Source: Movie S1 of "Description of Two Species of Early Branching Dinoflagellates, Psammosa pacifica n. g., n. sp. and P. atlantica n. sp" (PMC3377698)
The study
The authors isolated two heterotrophic flagellates from intertidal sandy beaches in Canada, grew them with prey, and described them by light and electron microscopy and gene sequencing.

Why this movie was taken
It is part of the basic light-microscope description of live Psammosa pacifica, isolated at Boundary Bay, British Columbia, and cultured with a small stramenopile flagellate as food. It shows the organism at a bottom surface; other movies in the set cover swimming. Live cells were viewed by differential interference contrast (DIC) with a camcorder on the microscope. It is a single panel with no fluorescent marker or treatment; the blue background and relief shading come from the optics. The cell has an anterior and a posterior flagellum. A text label marks the 'refractal body' (called the refractile body in the paper). No scale bar or clock is visible in the two frames checked, and the frame interval is not given; cells of this species are 7–8 µm long. Many frames are repeats.

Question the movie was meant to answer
What does a live cell look like at the bottom surface, and what, if anything, do the cell body and each flagellum do there?

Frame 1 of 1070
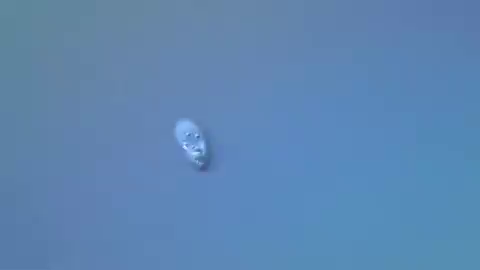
Psammosa pacifica is a single-celled predator, 7–8 µm long, that must find, catch and digest other cells, here a small stramenopile flagellate. It carries an anterior and a posterior flagellum. In eukaryotes generally, dynein motors slide the microtubule doublets of a flagellum past one another to bend it. In this species electron microscopy shows both flagella emerging just behind the apex on the ventral side, with their bases nearly at right angles (PMC3879320). Two such flagella can share the work of pulling, steering, anchoring or drawing in prey, and how they divide that work at a surface is what the movie can test.

In this frame one cell lies alone on the bottom, with no prey beside it. It keeps an elongated, asymmetric outline, broad at one end and narrowed at the other, which suggests a cortex or cytoskeleton holding its form. The cytoplasm is polarised: the broad end is smooth, while strongly refractile granules crowd the middle and the narrow end. These may be food vacuoles, stored reserves or the refractile body, but DIC shows only refractive-index differences and cannot identify them. Neither flagellum is resolved, so I cannot yet say which end is anterior. A single frame also cannot show whether the cell is resting, attached or gliding.

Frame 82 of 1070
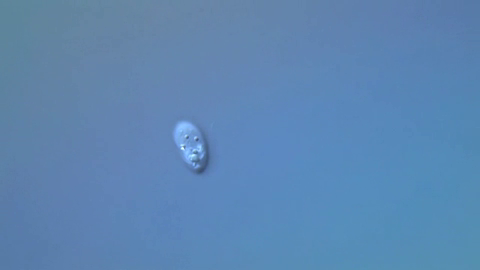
The cell is staying at one spot on the bottom rather than gliding or swimming away. Over these 81 frames its body shifts by about a twentieth of its length and ends turned by only about 4–7°. Most of that turning comes in one abrupt jerk near frames 50–56, a few degrees one way and then slightly more the other. A jerk that reverses is not what steady drift would give. A flagellar stroke is a more likely cause, although none is resolved.

The cytoplasm looks stable. Two round granules near mid-cell, a strongly refractile inclusion at the flank and a cluster toward the narrower end keep nearly the same arrangement, so there is no obvious streaming. They are probably held in a structured cytoplasm or are too large to diffuse far.

A very faint line shows just outside the flank near the smooth end, briefly just before the jerk and again at the end. It may be part of a flagellum, but it is too weak to trace to an insertion or assign as anterior or posterior. The cell is also a more even oval than I first described; compression in the opening frame exaggerated its taper.

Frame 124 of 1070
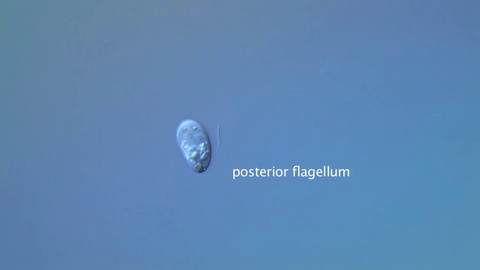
The cell holds its place on the bottom with its posterior flagellum extended beside it. The faint line I noted earlier is this flagellum, now labelled by the authors. It lies a short distance off the flank, with about half a cell length in focus, in a shallow curve that bends only slightly between views. No large travelling wave shows, so the flagellum is probably quiet or beating weakly, perhaps against the surface. Sampling and repeated frames could hide faster strokes. Its base is out of view, so its insertion and any anchoring role remain open, and the anterior flagellum is still unseen.

A shift in focal plane, not streaming, best explains the new look of the cytoplasm: the two mid-cell granules fade where they are while smaller ones sharpen nearer the broad end. Contrary to my first note, that end is therefore not granule-free. The largest refractile inclusions still crowd the narrower half, so the cell's internal polarity holds at this depth too.

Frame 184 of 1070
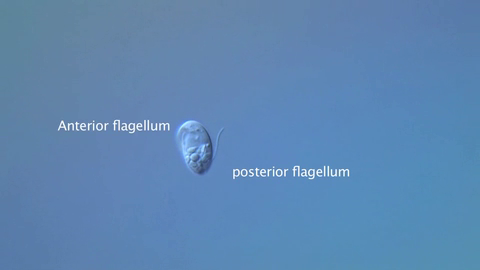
The posterior flagellum now makes one distinct stroke after a quiet period. It keeps its shallow curve beside the flank until about frame 165, then within a few frames its free end swings sharply away from the body and partly returns, leaving a gentle S-shape. A local change in dynein-driven sliding probably produces this bend. The body answers the stroke: it rocks several degrees against the outward swing, then back as the flagellum returns, and ends almost where it started. That is the drag reaction expected of a cell resting loosely on the bottom, and no rigid anchor is visible.

The flagellum can now be followed to the flank beside the granular half. Because both flagella of this species insert just behind the apex on the ventral side (PMC3879320), this is probably where it emerges from beneath the body, not its insertion.

The authors now label the anterior flagellum at the broad end. A curved ridge just inside that edge may be this flagellum lying over the body, or the rim of a groove. Rounded inclusions sharpening in the narrower half most likely reflect continued refocusing; some could be food vacuoles.

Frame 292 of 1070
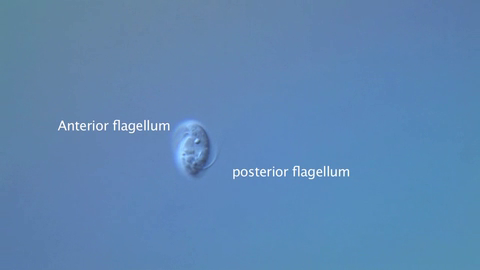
The posterior flagellum has settled into a repeating stroke. Its free part draws in along the flank, hooks at the tip and swings out within a few frames, straightens into an S, then returns more slowly toward the flank. Outward swings come at about frames 220 and 262, following the one near 168, so roughly 45 frames separate strokes; without a clock this is a spacing, not a beat rate. Reverse bends are generally thought to arise when dynein activity switches to the other side of the axoneme (PMC6249098), and that probably underlies this cycle.

The body rocks with each stroke. It tips several degrees against the outward swing, then turns further the other way as the flagellum is brought back. The two do not cancel, so the cell ends about 10° clockwise, as seen here, of where it began. Reaction to flagellar drag explains this timing better than drift, and it means contact with the bottom is loose.

As focus moves through the cell, the flagellum can be followed lower, to the edge of the narrow granular half, where it seems to pass over or under the body. A faint curved border outside the broad end could be the anterior flagellum wrapped around it, but may be a defocus halo. One round inclusion nearer mid-cell now stands out sharply; it could be the refractile body, though focus alone could explain its appearance.

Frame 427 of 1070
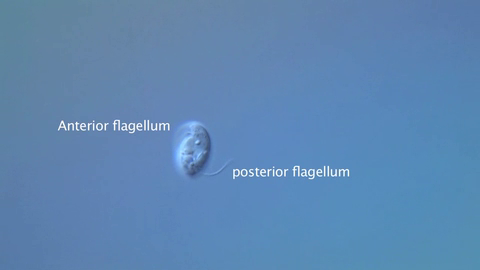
The posterior flagellum keeps sweeping, with outward swings near frames 307, 356, 379 and 414. Each time it curls in toward the flank, swings out almost at right angles to the cell's long axis, then slants back through an S. The spacing is no longer even, about 45–50 frames at first and then 24–36, so the strokes become more frequent. Changing bends along its length fit active dynein-driven sliding better than passive drift.

At this scale drag dominates, so a cell free to turn should rotate against such one-sided strokes, and it does. The body rocks back by several degrees with each outward swing, then turns about 8–11° the other way as the flagellum returns. Much of this cancels, leaving a net turn of roughly 6–10° over the interval in the same clockwise direction as before. The surface may slow the cell, but it does not hold it rigidly. The flagellum can now be traced almost to the narrow posterior tip, where it probably emerges from under the body.

The round mid-cell inclusion keeps its position through focus changes, so it is a discrete, probably held body, not yet identified. The curved border at the broad end also recurs without beating visibly, which is compatible with a quiet, wrapped anterior flagellum or a halo.

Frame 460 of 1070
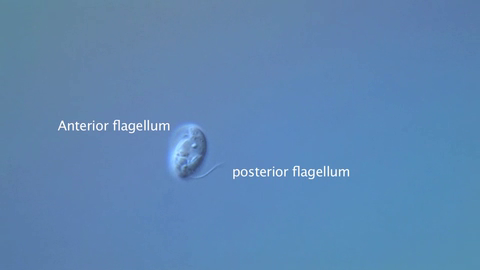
The posterior flagellum repeats its bending faster and through a narrower arc than before. It stays out to one side of the narrow posterior end. The part near the body holds much the same curve, while the outer part curls toward the anterior, flattens into an S, straightens and curls again. Two cycles are complete, with swings near frames 429 and 450, so the spacing has fallen to about 20 frames from the 45 or so seen earlier. Bends passing along the axoneme as dynein activity switches sides would produce this.

The cell body at first rocks with these strokes, then slips by about a tenth of its length away from the flagellum's side, starting around the second swing. It ends turned a further 6–7°. The shift, the turn and the strokes coincide, so flagellar push against a loose surface contact is the likely cause, although stage movement could add to the shift.

The large inclusions move together with the body, so the cytoplasm shows no streaming. The anterior flagellum still shows no distinct beat.

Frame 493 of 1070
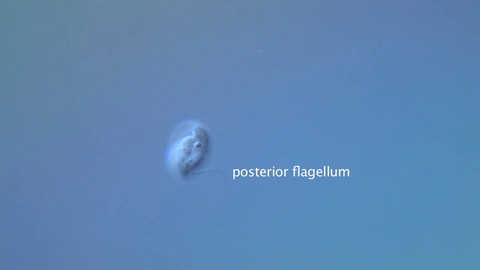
The posterior flagellum continues its repeated bending while the cell stays in place. Its outer part curls toward the anterior, swings out with the tip bent the opposite way, then passes through an S and curls again before returning to the extended shape. The outward swings fall near frames 469 and 490, again about 20 frames apart, so this is a cyclic beat with dynein-driven bends in both directions. The slip I noted earlier does not grow into gliding. The strokes do turn the body by another 5–10° in the same direction as before, so their net effect here is rotation, not travel.

As focus shifts, a narrow cleft near the anterior end and a faint lengthwise line become clearer in the body, while much of the margin blurs. Electron microscopy of this species describes a lobed ventral face with the flagella emerging just behind the apex and a gullet opening at it (PMC3879320), so the cleft may be part of that ventral relief, but a boundary between inclusions could look similar. The round inclusion beside it sharpens without changing place. The curved anterior border broadens with defocus, which strengthens the halo explanation but does not exclude a wrapped flagellum.

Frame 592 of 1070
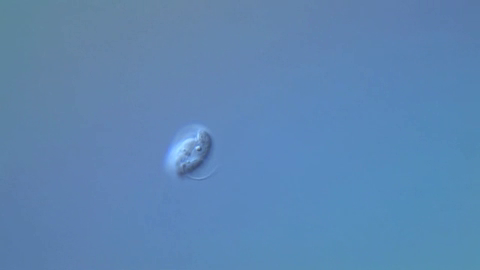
The posterior flagellum keeps cycling through bends while the cell turns slowly where it lies. From its extended position it curls toward the flank, lies close to the body, hooks its outer part the opposite way, draws in again and ends as a smooth arc curving toward the anterior. Outward swings come near frames 518 and 558, so strokes are less frequent than in the last two intervals. The part near the narrow posterior end changes direction much less than the outer part. This is probably not the flagellar base, which in this species lies just behind the apex (PMC3879320); the stretch between may be held in a groove or against the body.

Each swing comes with a small two-way jerk of the body, and together they leave it turned by about 10–15° in the same direction as before, without visible travel.

The anterior cleft stays in the same place as the cell rocks and focus changes, which makes a real groove or fold more likely than a chance boundary between inclusions. The round inclusion beside it switches from dark to bright without moving. A dense, lens-like body would do this through focus, so it is a candidate for the refractile body, though the authors have not labelled it yet. The anterior flagellum still shows no distinct beat.

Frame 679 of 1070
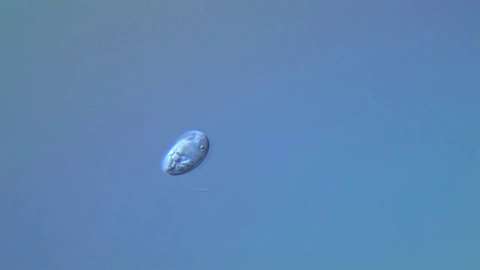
The posterior flagellum makes another outward sweep near frame 599, passes through a shallow S with its tip lifted toward the anterior, then fades from view as focus shifts to a level where the body's outline is sharp. Its disappearance does not mean that beating stopped: the body gives further two-way jerks, near frames 652 and 664–672, like those that accompanied earlier visible strokes. A short, faint line comes and goes beyond the posterior flank, apparently unconnected to the cell. This is probably a piece of the flagellum crossing the focal plane, which would mean the flagellum also extends in depth. Over the interval the cell turns by a further 10–17° in the same direction, with little travel.

The flagellum, anterior cleft and round mid-cell inclusion fade over much the same interval, so they probably lie nearer one face of the cell, though which face is unclear. The inclusion fades where it is while a smaller one sharpens near the anterior flank, so these are two bodies and either could be the refractile body. Large rounded inclusions, possibly food vacuoles, still crowd the posterior half.

With the anterior margin sharp, the outer border is gone, so that border was most likely a defocus halo. This does not exclude an anterior flagellum lying closer in, along the ridge just inside the front edge.

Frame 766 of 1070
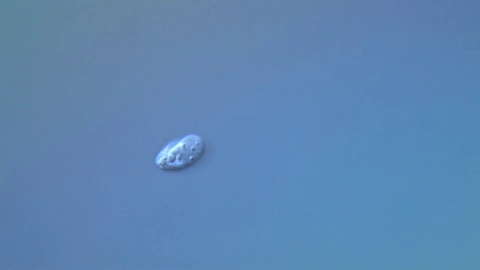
The cell pivots by about 15–20° without gliding away, continuing the one-way turning of the earlier intervals. The turn is made in jerks, near frames 692, 713, 740 and 763. In each the body tips slightly one way and then turns further the other, as it did when posterior-flagellum strokes were in view. A short flagellar segment still comes and goes beyond the flank until about frame 711. The flagellum is therefore probably still beating just outside the focal plane and turning the cell against a loose contact with the bottom. Steady drift would not give such paired reversals.

As the turn ends, one flank develops a notch, with an oblique edge running from it toward the posterior end and making the body look two-lobed. The focal plane has probably reached a groove or depression on one face, perhaps helped by a slight roll; real bending of the body is less likely but not excluded. The notch appears near the other end of the focal range from the anterior cleft, so the two may be on different faces.

Several small inclusions now sharpen in the anterior half, while larger ones remain posterior. A bright inclusion at mid-flank, beside the notch, lies where the strongly refractile one sat in the opening frames and is probably the same body back in focus.

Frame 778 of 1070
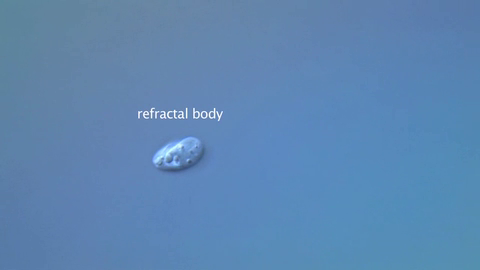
The cell turns about 5° further, mostly as the tail of the jerk that began near frame 763, and then rests. Neither flagellum is in focus, but the jerk has the same two-way form that accompanied visible posterior-flagellum strokes, so a stroke outside the focal plane is the likely cause.

The authors now label the refractile body, but with no pointer. Two inclusions compete. The largest smooth, round one, in the posterior half, stands out at this depth. The mid-flank one was the most strongly refractile inclusion in the opening frames and sharpened again just before the label, but is less distinct now. The round body beside the anterior cleft had already faded from focus, which weakens that choice. High refractivity means densely packed material, such as a lipid or carbohydrate reserve or the contents of a food vacuole, and DIC cannot choose among these. The inclusions keep their arrangement as the body turns, so they are carried with the cytoplasm rather than circulating.

The flank notch becomes shallower while the oblique edge persists. That fits a surface groove seen at a slightly different focus or roll better than active bending of the body.

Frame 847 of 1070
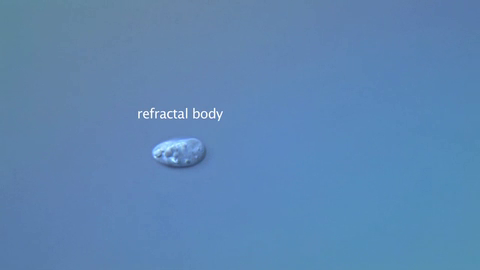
The cell pivots again, by about 12–16°, while its centre stays almost in place. After a brief hold, nearly all of the turn comes in two jerks, near frames 794 and 817, each followed by a slow partial slip back. This is the rhythm and form of body movement seen earlier with each visible stroke of the posterior flagellum, so that flagellum is probably still beating outside the focal plane. A loose contact with the bottom would allow this turning on the spot without gliding.

The large smooth posterior inclusion, one candidate for the refractile body, turns with its neighbours and keeps its place relative to the posterior tip. This again fits a body held in the cytoplasm rather than one circulating through it, and it shows no sign of splitting, fusing or being expelled.

The flank notch remains shallow while the oblique edge softens, so the outline is a smoother oval. Roll or refocusing probably explains this, and DIC relief also changes with orientation, so it is not evidence that a groove closes.

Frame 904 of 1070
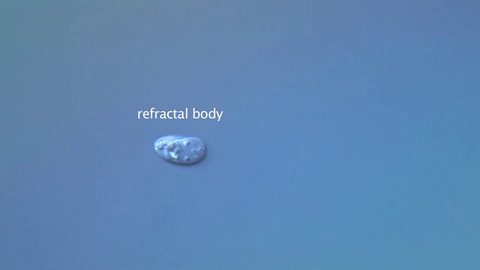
The cell keeps pivoting on the spot, turning about 10–12° further while its centre shifts by less than a tenth of its length. It mostly holds its angle and turns in two jerks, near frames 862 and 893, about 30 frames apart. Each begins with a slight tip the wrong way. That is the same two-way movement that visible posterior-flagellum strokes produced, so an unseen stroke is the likely cause. The body remains free to turn where it rests, yet still does not glide.

As the turn ends, the shallow notch returns on the same flank, making the body look two-lobed again. Its reappearance favours a lasting groove or depression brought back into view by focus or roll, over a passing deformation, although a flexible cell surface could also contribute.

The large posterior inclusion turns with its neighbours but now looks less separate from them. Small anterior inclusions sharpen at the same time, so this is probably a change of depth rather than fusion.

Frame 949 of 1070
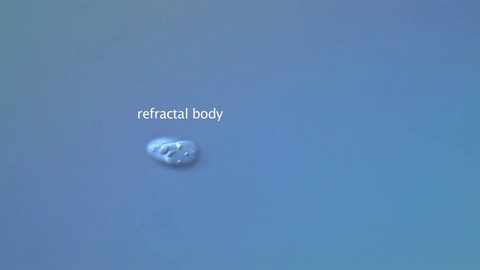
The cell shows almost no net turn and slips slowly along its long axis, posterior end first, by about an eighth of its length. The shift builds mainly between about frames 915 and 950. Its steady angle hides motion: the body slides back by several degrees, then jerks forward again near frame 930, so the stroke-like rocking goes on. Backward slippage is not evidence of directed gliding: an out-of-focus flagellum could be pushing, but drift or stage movement could also shift the cell, and there is no fixed landmark to separate them.

The flank notch and its oblique edge deepen as the outer margin blurs. Inclusions on the anterior side of the edge sharpen while the posterior lobe softens, so the two lobes probably reach different depths, with a groove or fold between them. That strengthens the case for lasting surface relief.

Two rounded inclusions beside the edge now stand out, while those nearer the posterior tip fade. One is the bright body at mid-flank, in the same place in the cell as the strongly refractile inclusion of the opening frames, which makes it a serious candidate for the refractile body.

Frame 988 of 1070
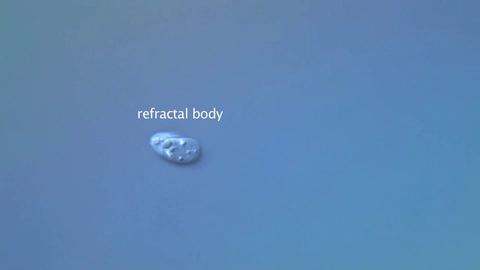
The cell makes one more small pivot, about 5–10° net, and then rests again. Most of it comes in one sharp jerk near frame 958–960; the body then slips partly back before another small jerk begins at the end. The earlier backward slip does not continue and is partly undone, which further argues against sustained gliding. Loose contact with the bottom would allow such stop-and-start turning. The jerk, about 30 frames after the last one, fits a beating posterior flagellum that remains out of view.

The posterior lobe and its inclusions sharpen while those in the anterior lobe stay distinct, so the depth difference I inferred between the lobes is probably small. The oblique edge persists with both sides in focus, which still favours a real groove or fold over a focus effect.

The large smooth inclusion beside that edge again stands out, and with the mid-flank one remains a plausible refractile body. Its neighbours keep their relative positions through the turn, with no sign of streaming.

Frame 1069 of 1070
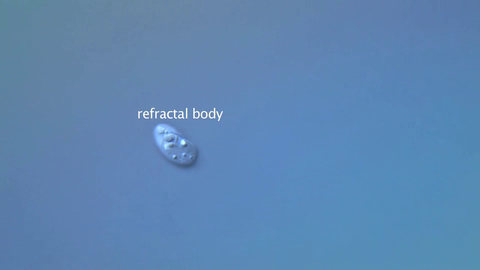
The cell pivots again, by roughly 25–30°, while its centre stays almost in place. The turn is made mainly in two jerks, near frames 1020 and 1052, about 30 frames apart, with a slight reversal before each. Its two ends swing in opposite directions, so the rest I noted earlier was only a pause. Turning about its middle without gliding fits loose contact with the bottom better than tethering at one tip. The posterior flagellum is out of view, but these jerks have the form and much the same rhythm as those that matched its visible strokes, so it is probably still beating.

The flank notch flattens while the inclusions keep their relative places. Slight roll or refocusing probably explains this, with the body otherwise holding its form.

A round inclusion on that flank, near mid-cell, sharpens until it outshines the larger ones. It lies at the same place in the body as the strongly refractile inclusion of the opening frames, beside similar small round granules, so it is almost certainly that body returned to focus and not one newly formed. It is now my preferred candidate for the refractile body, ahead of the large posterior inclusion, though the label does not point to it.

Overall, the movie shows an active posterior flagellum and a cell that turns in stroke-like jerks without sustained gliding; it leaves the anterior flagellum's role unresolved.

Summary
*Psammosa pacifica*, a predatory flagellate, stays on the bottom as a form-stable oval and turns almost on the spot. In other eukaryotes, dynein-driven sliding of microtubule doublets bends flagella, and this probably powers the posterior flagellum here. It is quiet until about frame 165, then sweeps repeatedly. It curls toward the flank, swings out within a few frames, and returns more slowly through an S. Strokes are about 45 frames apart at first, then 15–50. It leaves focus after about frame 635, with fragments visible to about 711.

Every clear stroke comes with a jerk of the body. The cell tips several degrees against the outward swing, then turns about 8–10° the other way as the flagellum returns. The difference adds up. The narrow posterior end swings progressively the same way through frames 1, 292, 592, 847 and 1069, by roughly 160° in total, almost all after frame 200. The same two-way jerks continue, about 30 frames apart, when no flagellum is in view, so it is probably still beating then. The body also creeps by about a third of its length overall, with no sustained gliding.

Inclusions turn with the body without streaming, and the larger ones mostly stay posterior. Many apparent internal changes come from refocusing: the focal plane passes from one face of the cell to the other and back.

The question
The movie answers this partly. It clearly shows an oval cell, broad anteriorly and narrow posteriorly, packed with refractile inclusions (frames 1, 847 and 1069). The posterior flagellum beats actively (frames 168 to about 635), and the cell body rocks and turns in step with it.

It does not establish what the anterior flagellum does. Its label (from frame 184) lies beside a curved ridge just inside the front edge, which could be the flagellum lying close against the cell, or a groove rim. The fainter border outside that edge is most likely a defocus halo. In the companion clip of a swimming cell, fine arcs near the front are probably this flagellum; nothing so distinct is resolved here. In the related *Oxyrrhis marina* the transverse flagellum partly wraps the cell from a ventral furrow (PMC5029500).

Attachment and the true beat rate stay open, because there is no clock. Insertion is hidden here, but electron microscopy places both flagella just behind the apex on the ventral side (PMC3879320), so the posterior one probably runs along the body before emerging near the narrow end. The refractile body is labelled from about frame 769 without a pointer.

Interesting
1. The cell turns in one direction by repeated unequal rocking. I am confident of the turn and of its link to visible strokes, and fairly confident that unseen strokes drive the later part. Why the return turns the body more than the outward swing is unknown; friction with the bottom or a handed stroke are guesses. High-speed filming of free and immobilised cells with tracer beads would test it.

2. A cleft near the anterior end (frames 292–641) and a flank notch with an oblique edge (frames 766–988) suggest lasting grooves or folds. They sharpen at different focal levels, so they are probably on different faces. The cleft could belong to the lobed ventral face described by electron microscopy (PMC3879320), but that match is a guess. Focal stacks and filming prey capture would help.

3. One bright inclusion at mid-flank is equally strong in frames 31–81 and at 1007–1069, at the same place in the body, and vanishes only when focus is elsewhere. It is my best candidate for the refractile body, with moderate confidence. Lipid and carbohydrate stains and labelled prey would separate a reserve from a food vacuole.

